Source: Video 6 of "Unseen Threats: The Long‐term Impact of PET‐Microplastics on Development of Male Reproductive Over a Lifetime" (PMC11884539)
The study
The authors fed male C57BL/6N mice plastic particles (PET microplastics, made by grinding water bottles) in their food at 5 mg per week from 5 to 34 weeks of age, and compared the testis, epididymis and sperm with those of control mice.

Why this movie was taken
It is one of six videos (S1-S6) for comparing sperm motility between the control (CON) and microplastic-fed (PET) groups. The opening frame is labelled "CON (3)", so this appears to be the third control sample; the supplement does not describe this file separately, so its place in the set is somewhat unsure. Sperm came from the cauda epididymis and were filmed in brightfield, without fluorescent markers. It is a single panel. Videos were taken with 10x and 40x objectives; which was used here is not stated. The printed scale bar reads 30 µm, but the sperm look short against it for mouse sperm, so treat sizes with caution. No clock is printed and the frame interval is not given.

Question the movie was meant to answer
How do sperm from a control mouse move, for comparison with sperm from microplastic-fed mice?

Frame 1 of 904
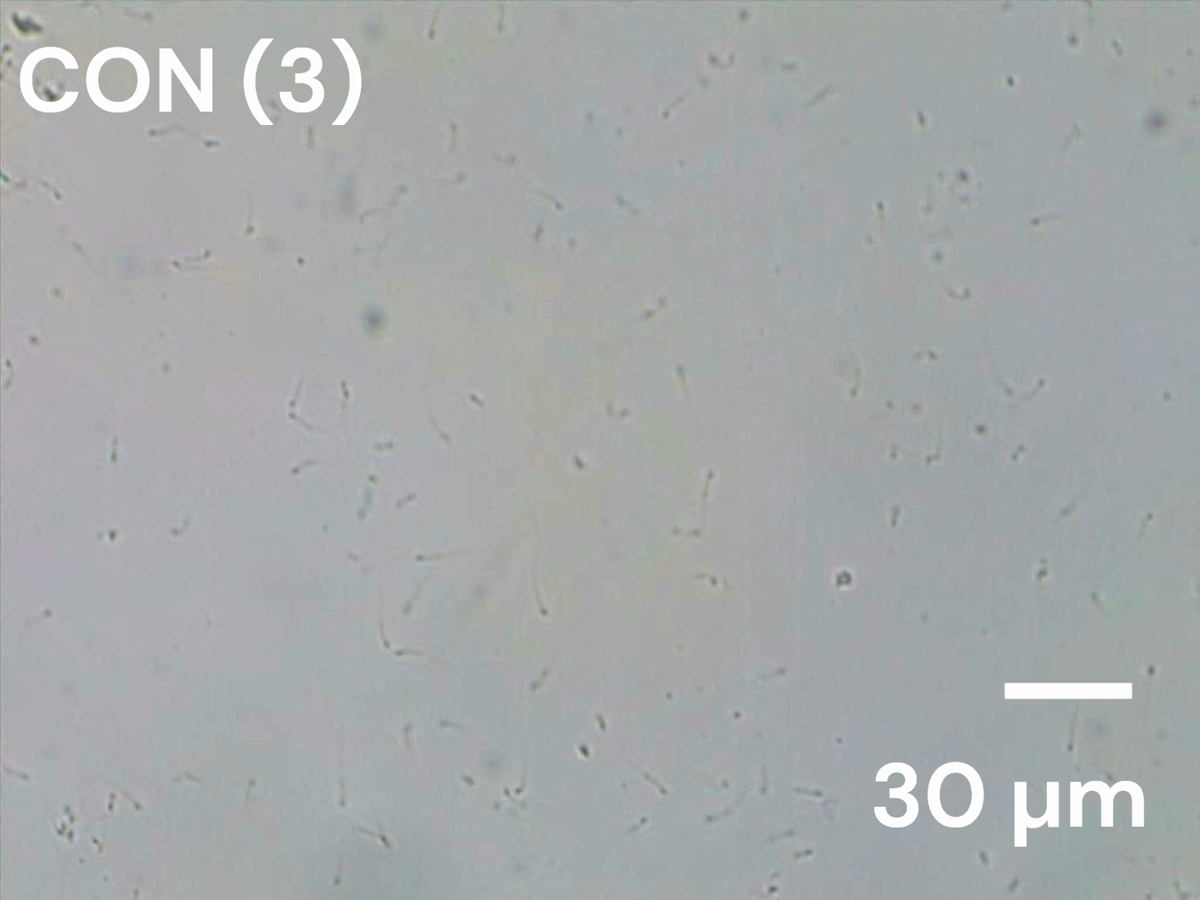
These are mature sperm from the cauda epididymis of a control mouse, the store where sperm that have gained the capacity to swim are held nearly still until release. Each cell has a compact head carrying the DNA and acrosome, a midpiece sheathed in mitochondria, and a long, thin principal piece. From other work, bicarbonate in the medium raises cAMP, protein kinase A is activated (PMC4298566), and axonemal dynein, fuelled by ATP from glycolysis and mitochondria, bends the flagellum faster. The movie asks how well this machinery propels control sperm, as a baseline for the microplastic-fed mice.

Here the sperm are dispersed, mostly single, and point in all directions, so no common heading is evident. Most show a dark head with a short, tapering tail; the thin distal flagellum has little brightfield contrast. Hidden tails cannot explain the small sizes, though: against the scale bar even the heads come out under 2 µm and the longest traceable cells under 20 µm, while a mouse flagellum measures about 125 µm (PMC6023239), so the bar itself is probably several-fold too small. Some tails are nearly straight and others curved, consistent with different beat phases but also with fixed bends in inactive cells. Blurred bodies suggest cells or particles at other depths. One frame cannot separate swimming sperm from immotile ones.

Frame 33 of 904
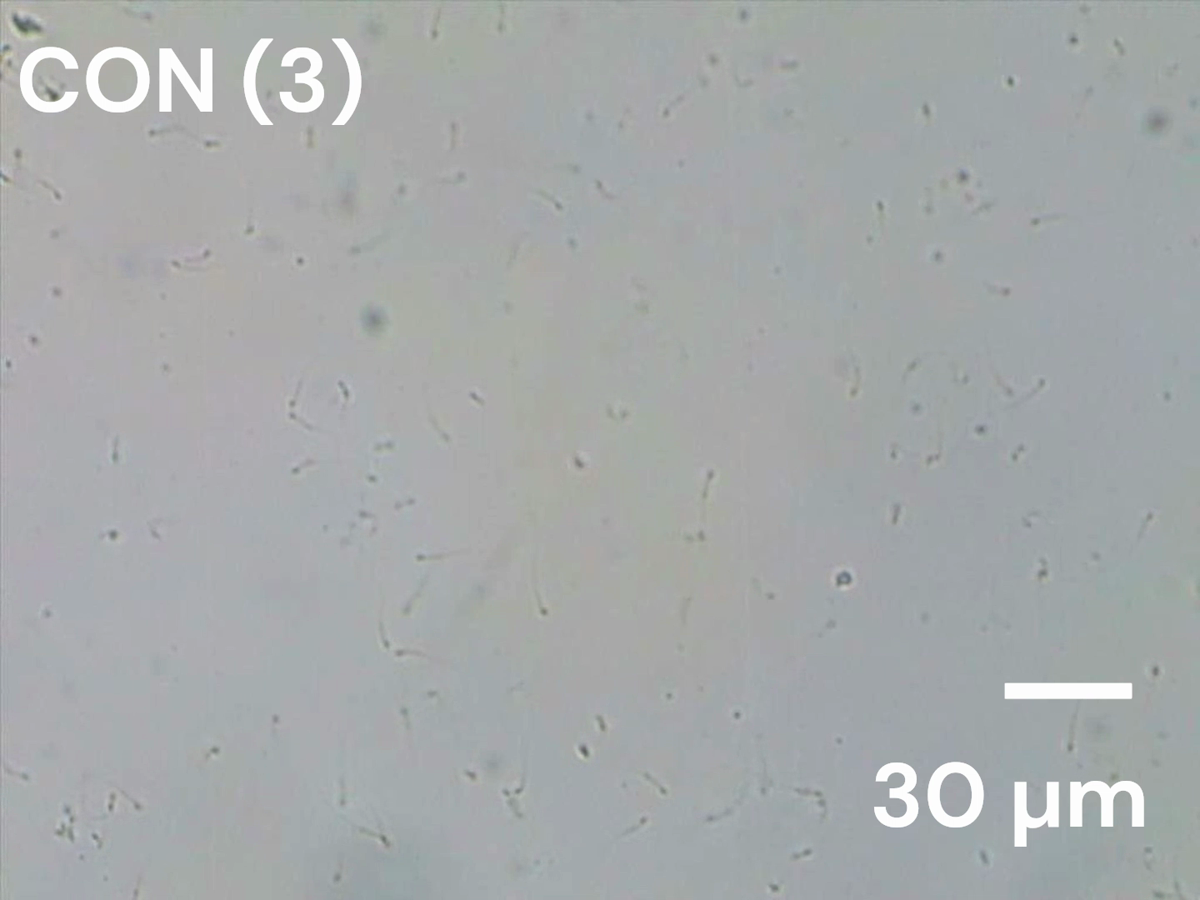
The control sperm already separate into three behaviours: swimming, beating without travel, and stillness. On the right, three neighbouring sperm each move by more than a visible cell length, one up and to the right, one directly rightward and one down and to the right. Such diverging courses in one small region point to thrust from each cell's own dynein-driven beat. Nearer the centre, another sperm works upward by about half its visible length while changing outline.

A second group stays put but changes shape: one central cell repeatedly alters its bend with little net travel. Its axoneme is active while the head is probably stuck to the glass, or the beat is too weak or asymmetric to propel it.

A large share, including the long-tailed cells left of centre and several near the upper left, keep the same position and tail curve. These may be dead, quiescent or adhered. If they are held by the glass, their stillness says nothing about flow in the medium, so a slow drift of unattached cells is not excluded. Even this control sample is mixed, and without a frame interval no absolute speed can be given.

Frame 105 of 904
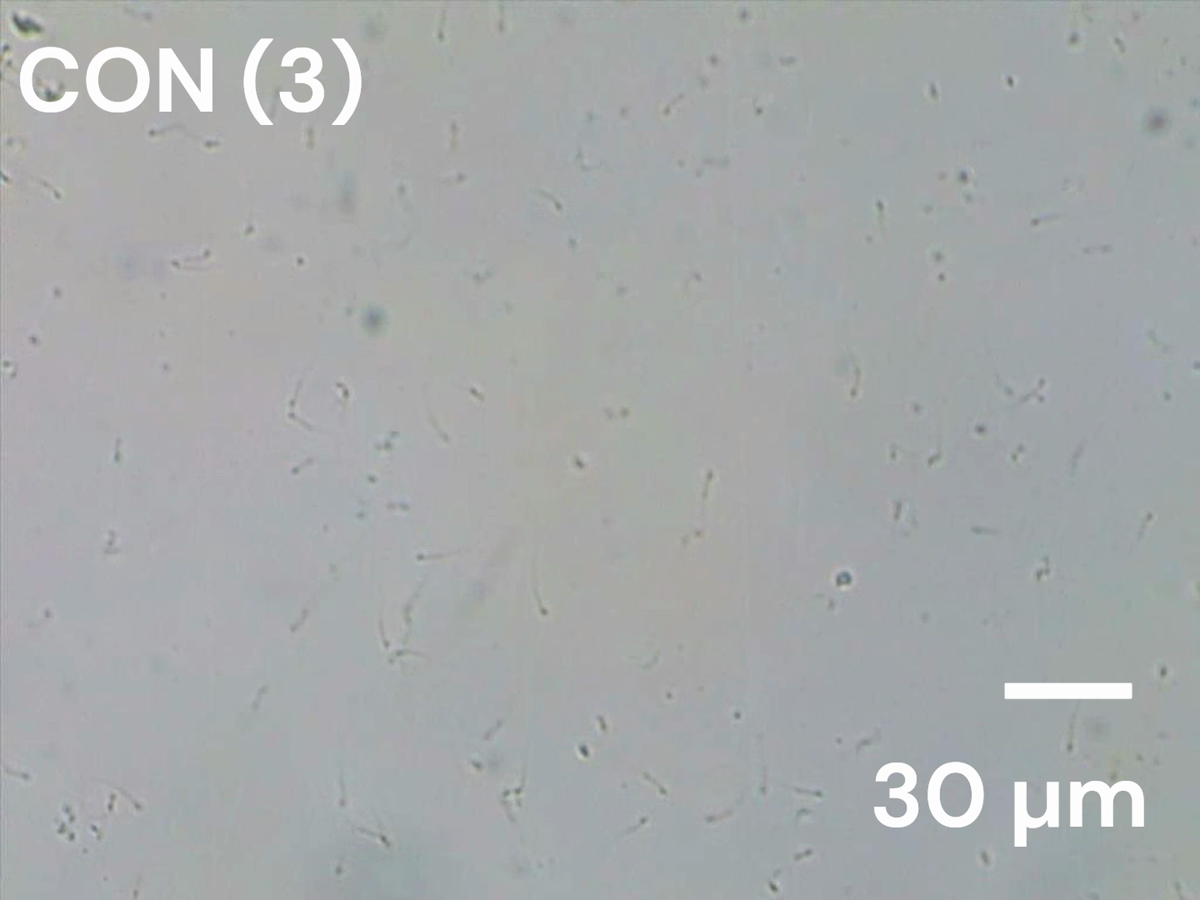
Progressive swimming is now plain in these control sperm, because many hold a course for two or more visible lengths. In the centre, one sperm climbs by more than two visible lengths, redrawing its bend as it goes, while its neighbour shifts leftward by less than one. To the left of the long-tailed group, two sperm pass in opposite directions, one travelling down and to the left by about three lengths, the other climbing up and to the right by about as much in half the time. On the right, another climbs by about three lengths. These opposed paths mean that each axoneme is producing its own thrust.

Another central cell flips between a bent and a straighter outline at one spot, which fits a tethered head. A few small, unbending bodies shift together by a fraction of a cell length, upward and slightly to the right, so the medium probably carries a weak flow. It is far slower than the swimmers and does not move the long-tailed cells, which suggests that these are attached. Neither a general activation nor a loss of motility is evident.

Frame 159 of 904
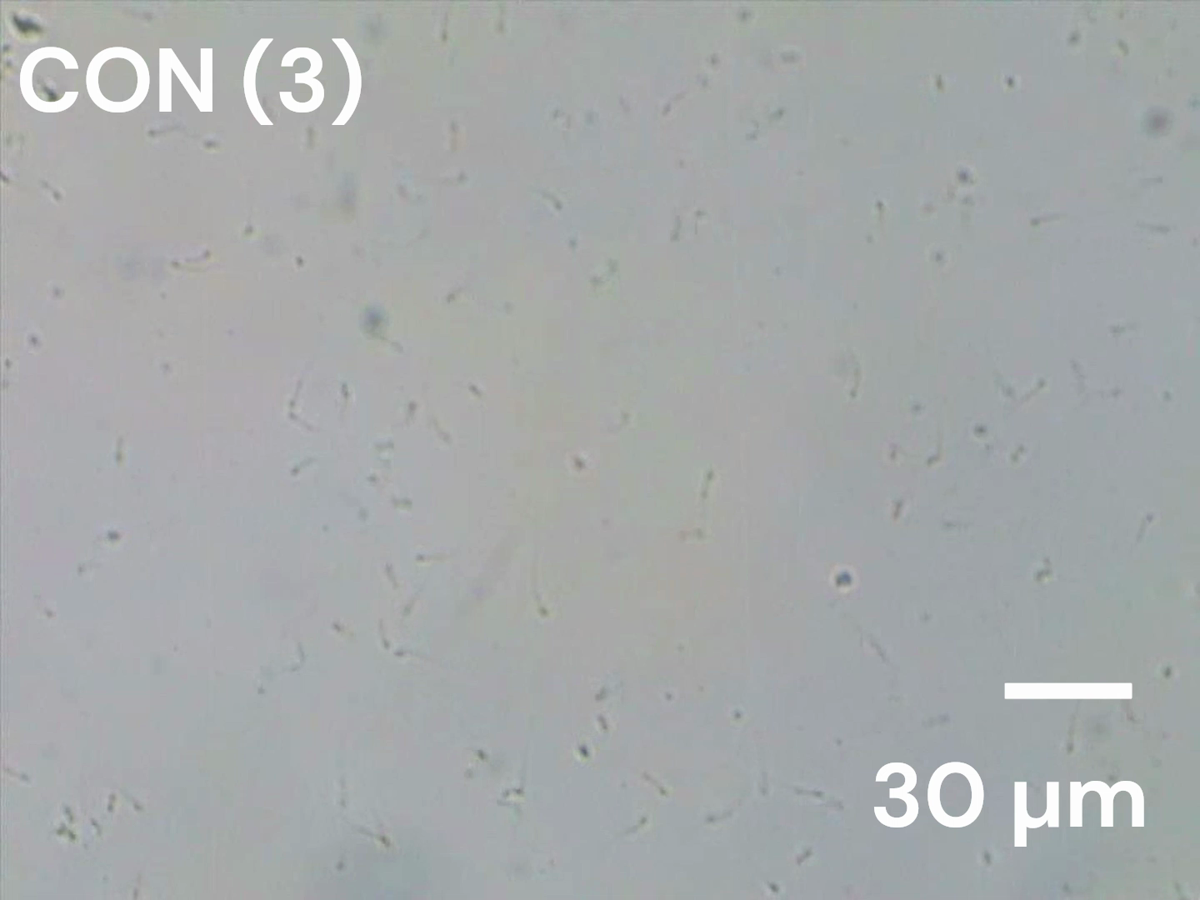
Control sperm that beat on the spot and control sperm that travel now work side by side in the same medium. One central cell alternates between compact and curved outlines without leaving its place. Another, at the lower end of a motionless upright neighbour, keeps its head fixed while its tail swings rhythmically from lying along the neighbour to lying crosswise, taking about 16 frames per cycle. Dynein is still bending these axonemes, so ATP supply has not failed, and a head stuck to the glass is the likely reason for the lack of progress. From other work, mouse sperm tethered at the head pivot about the attachment point in this way (PMC6023239).

The sperm that was climbing in the centre goes on upward by another two lengths, while one from above comes down toward it. Beside the pair of still sperm left of centre, a sperm climbs past their heads, and another follows from below past the fixed long-tailed cells. To the right, a sperm moves downward and to the right past the round particle. The swimmers share no heading, so their own beat, not the weak flow, carries them.

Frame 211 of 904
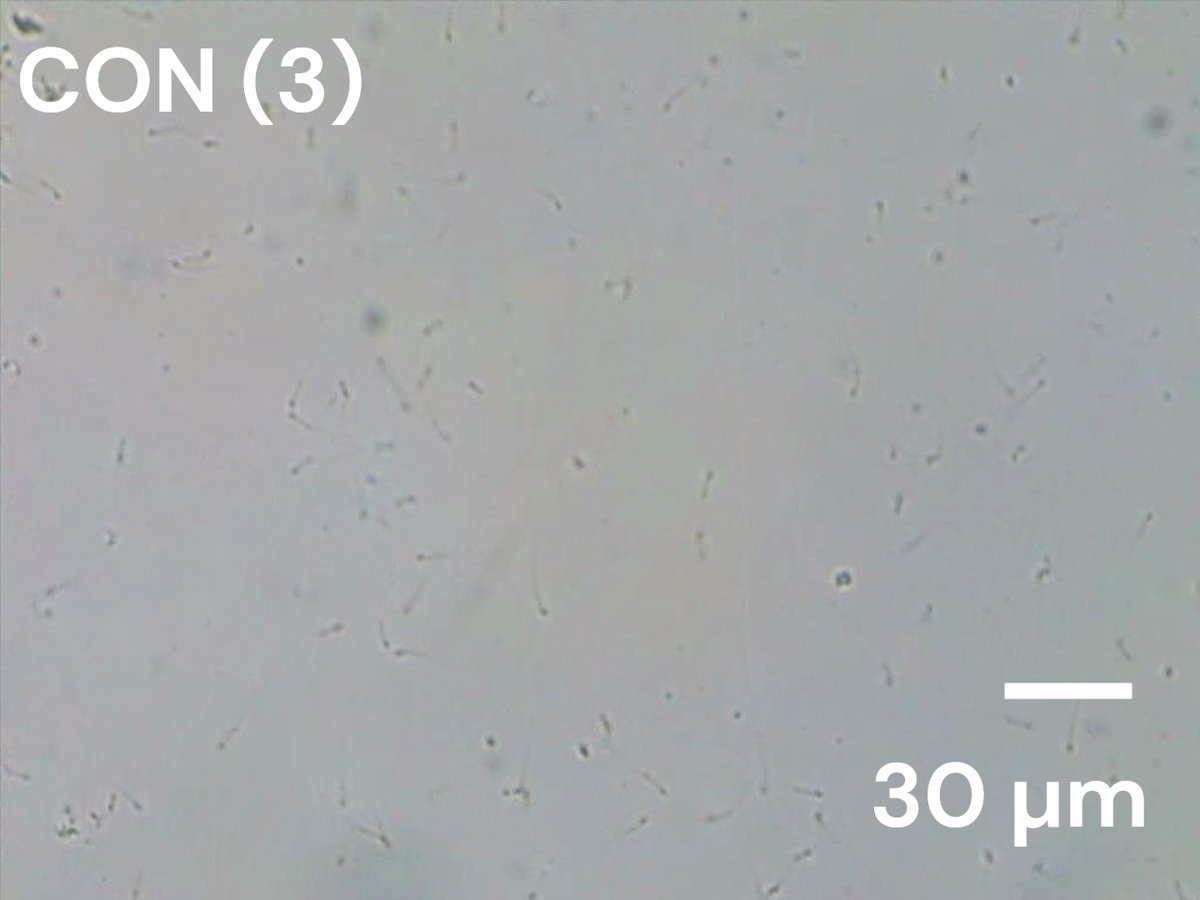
Swimming brings control sperm into contact: in the upper centre, one sperm travels down and to the left by about two and a half visible lengths, switching between compact and elongated outlines, until it lies almost against a neighbour that is flexing with little travel. Over the same interval the sperm that had been climbing from the centre leaves in the opposite direction, up and to the right. A chance meeting of independent swimmers explains this; nothing shows that they adhere or attract each other.

The cell at the lower end of the upright sperm still swings in place about a fixed head, so tethering and free swimming coexist. A sperm that lay below the blurred round body moves down into the long-tailed group, close to a fixed curved cell, while another climbs through the same group, so shapes there rearrange around cells that do not move. Sperm have also left the lower left and right, by swimming away or changing depth.

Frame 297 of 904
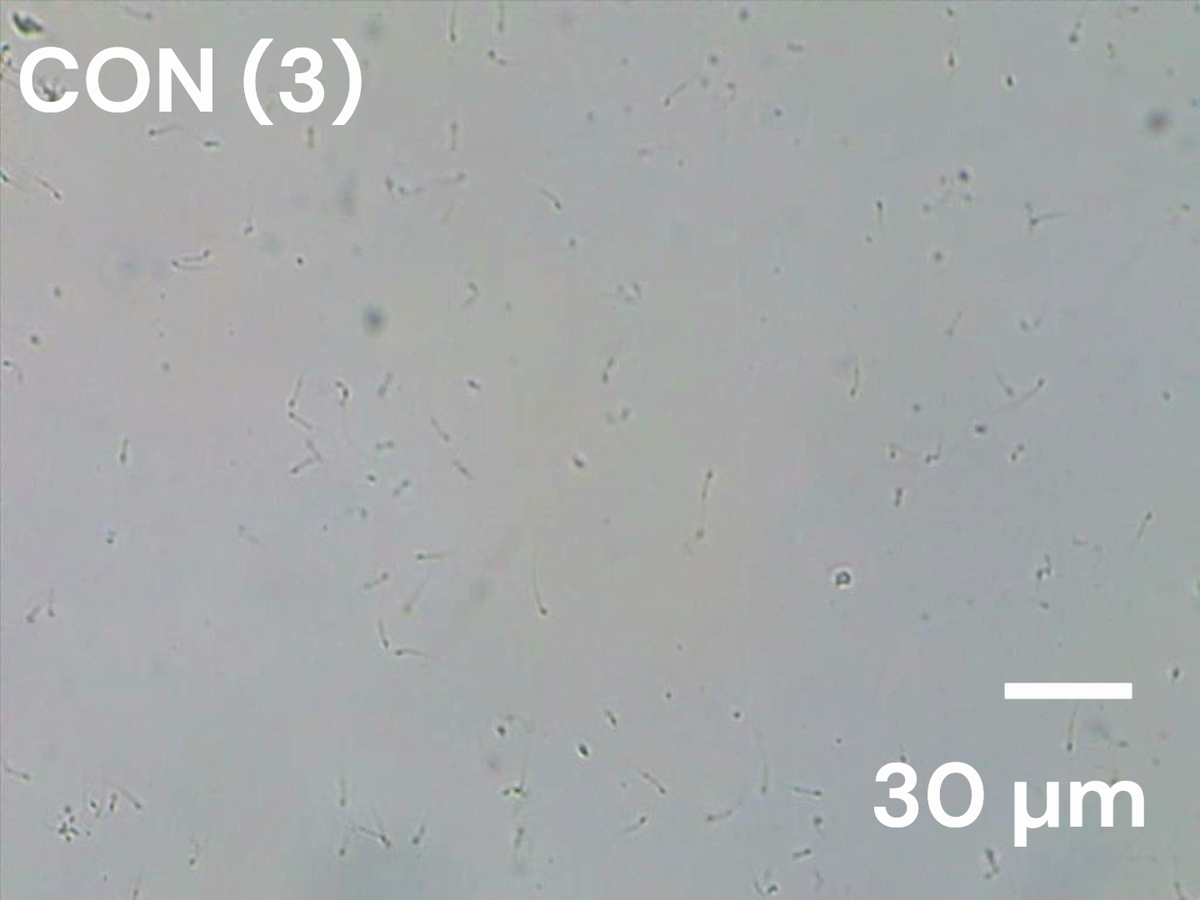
Two sperm that met in the upper centre have now parted, showing that the contact was transient rather than lasting adhesion or agglutination. After briefly overlapping, one stays near the meeting point, flexing, while the other travels downward by nearly three visible lengths. Its course takes it close to a third cell, which keeps flipping its outline at nearly the same spot and is probably tethered. Farther left, another sperm climbs by more than two lengths, so the headings remain independent and self-driven.

Among the long-tailed group left of centre, one sperm keeps its place while its outline changes from nearly straight to hooked, so its axoneme is still bending. Another slides down and to the right past a fixed curved cell until it lies below it. The swinging cell below the upright sperm also stays active in place. Fixed cells keep their posture, and the mix of progressive, sluggish and stationary sperm shows no clear change, with no sign that motility is running down.

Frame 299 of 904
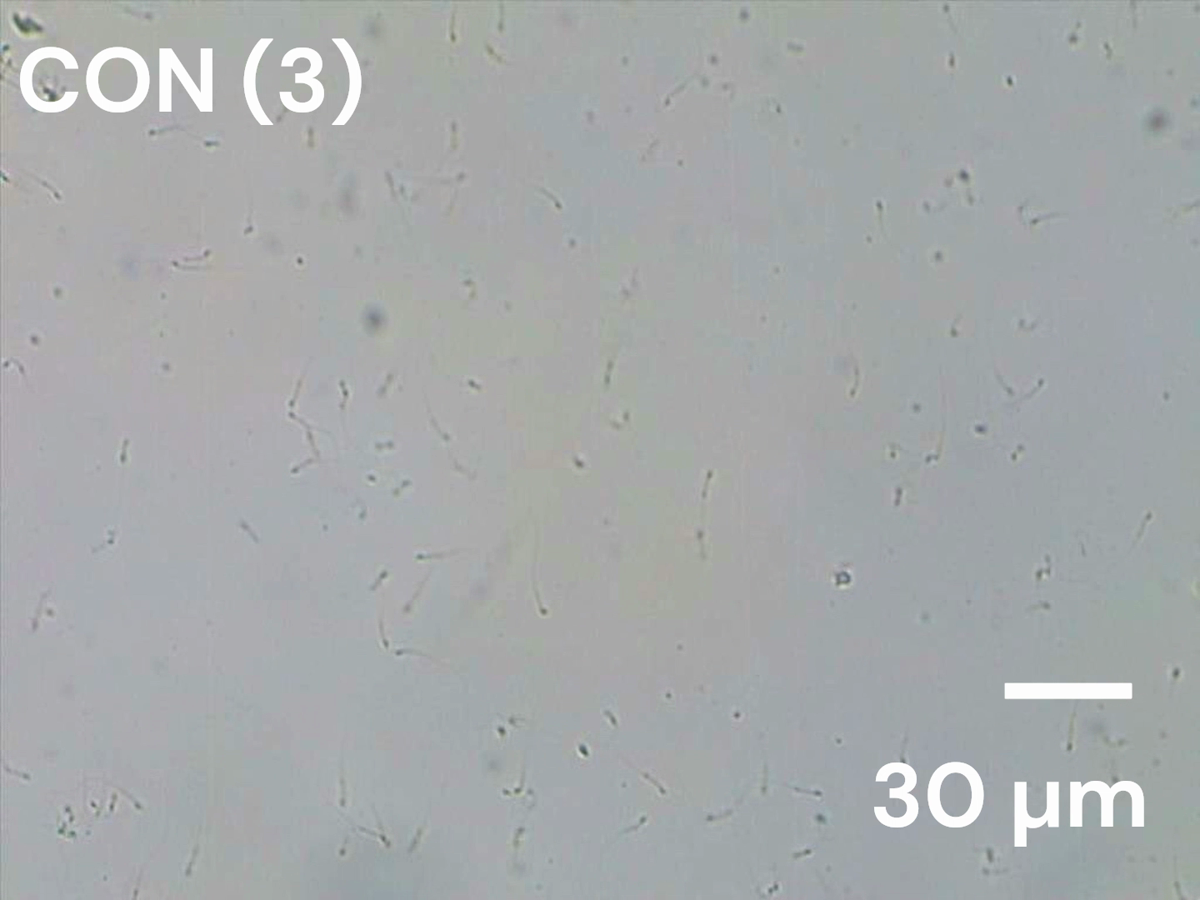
The flagellar beat of these control sperm shows more than their travel over two frames: several cells redraw their bend while their heads scarcely move. In the upper centre, one sperm opens from a compact, curled outline to an elongated one, and the cell below it straightens. The sperm beneath the upright neighbour swings its tail from a slant to nearly straight down. Left of centre, the hooked sperm is straight again. These cells beat once in roughly 10 to 16 frames, so two frames cover only about a fifth to an eighth of a cycle.

The tail beneath the upright neighbour swings from straight down to one side and back, hardly crossing to the other side. Dynein on opposite sides of the axoneme is probably still alternating, but around an already bent mean shape. From other work, the mouse flagellum also sweeps out of plane on every beat (PMC6023239), which would make tails fade and sharpen within a cycle. Stationary cells keep their posture, although some of their tails also look sharper, so tail visibility alone is not evidence of beating here.

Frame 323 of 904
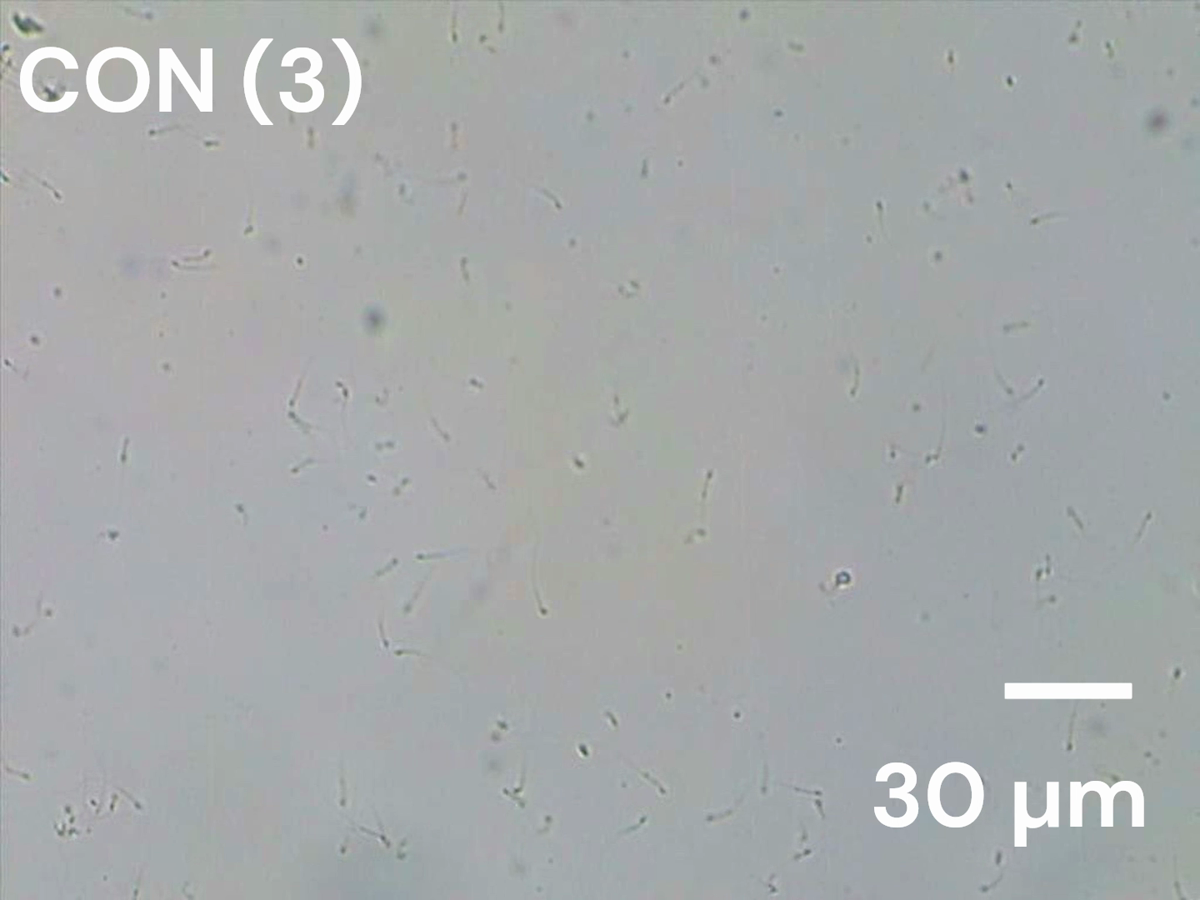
The control sperm again show active beating producing very different amounts of travel. The sperm that parted from its neighbour in the upper centre keeps moving downward, by more than its own visible length, until it overlaps the third, outline-flipping cell. That third cell hardly shifts, which supports tethering, and nothing yet shows adhesion between the two. The parting partner above stays put, alternating between crosswise and compact outlines.

The cell below the upright sperm repeatedly passes through straight, hooked and slanted postures about a fixed head, completing about one and a half cycles in this interval, so its axoneme is beating regularly. To the right, another sperm travels downward and to the left while growing fainter, probably swimming obliquely out of focus. A further sperm, which had come up against the round particle from the right, emerges on its left side and swims on, so contact did not hold it. Many other sperm keep their positions, and there is no clear loss of motility.

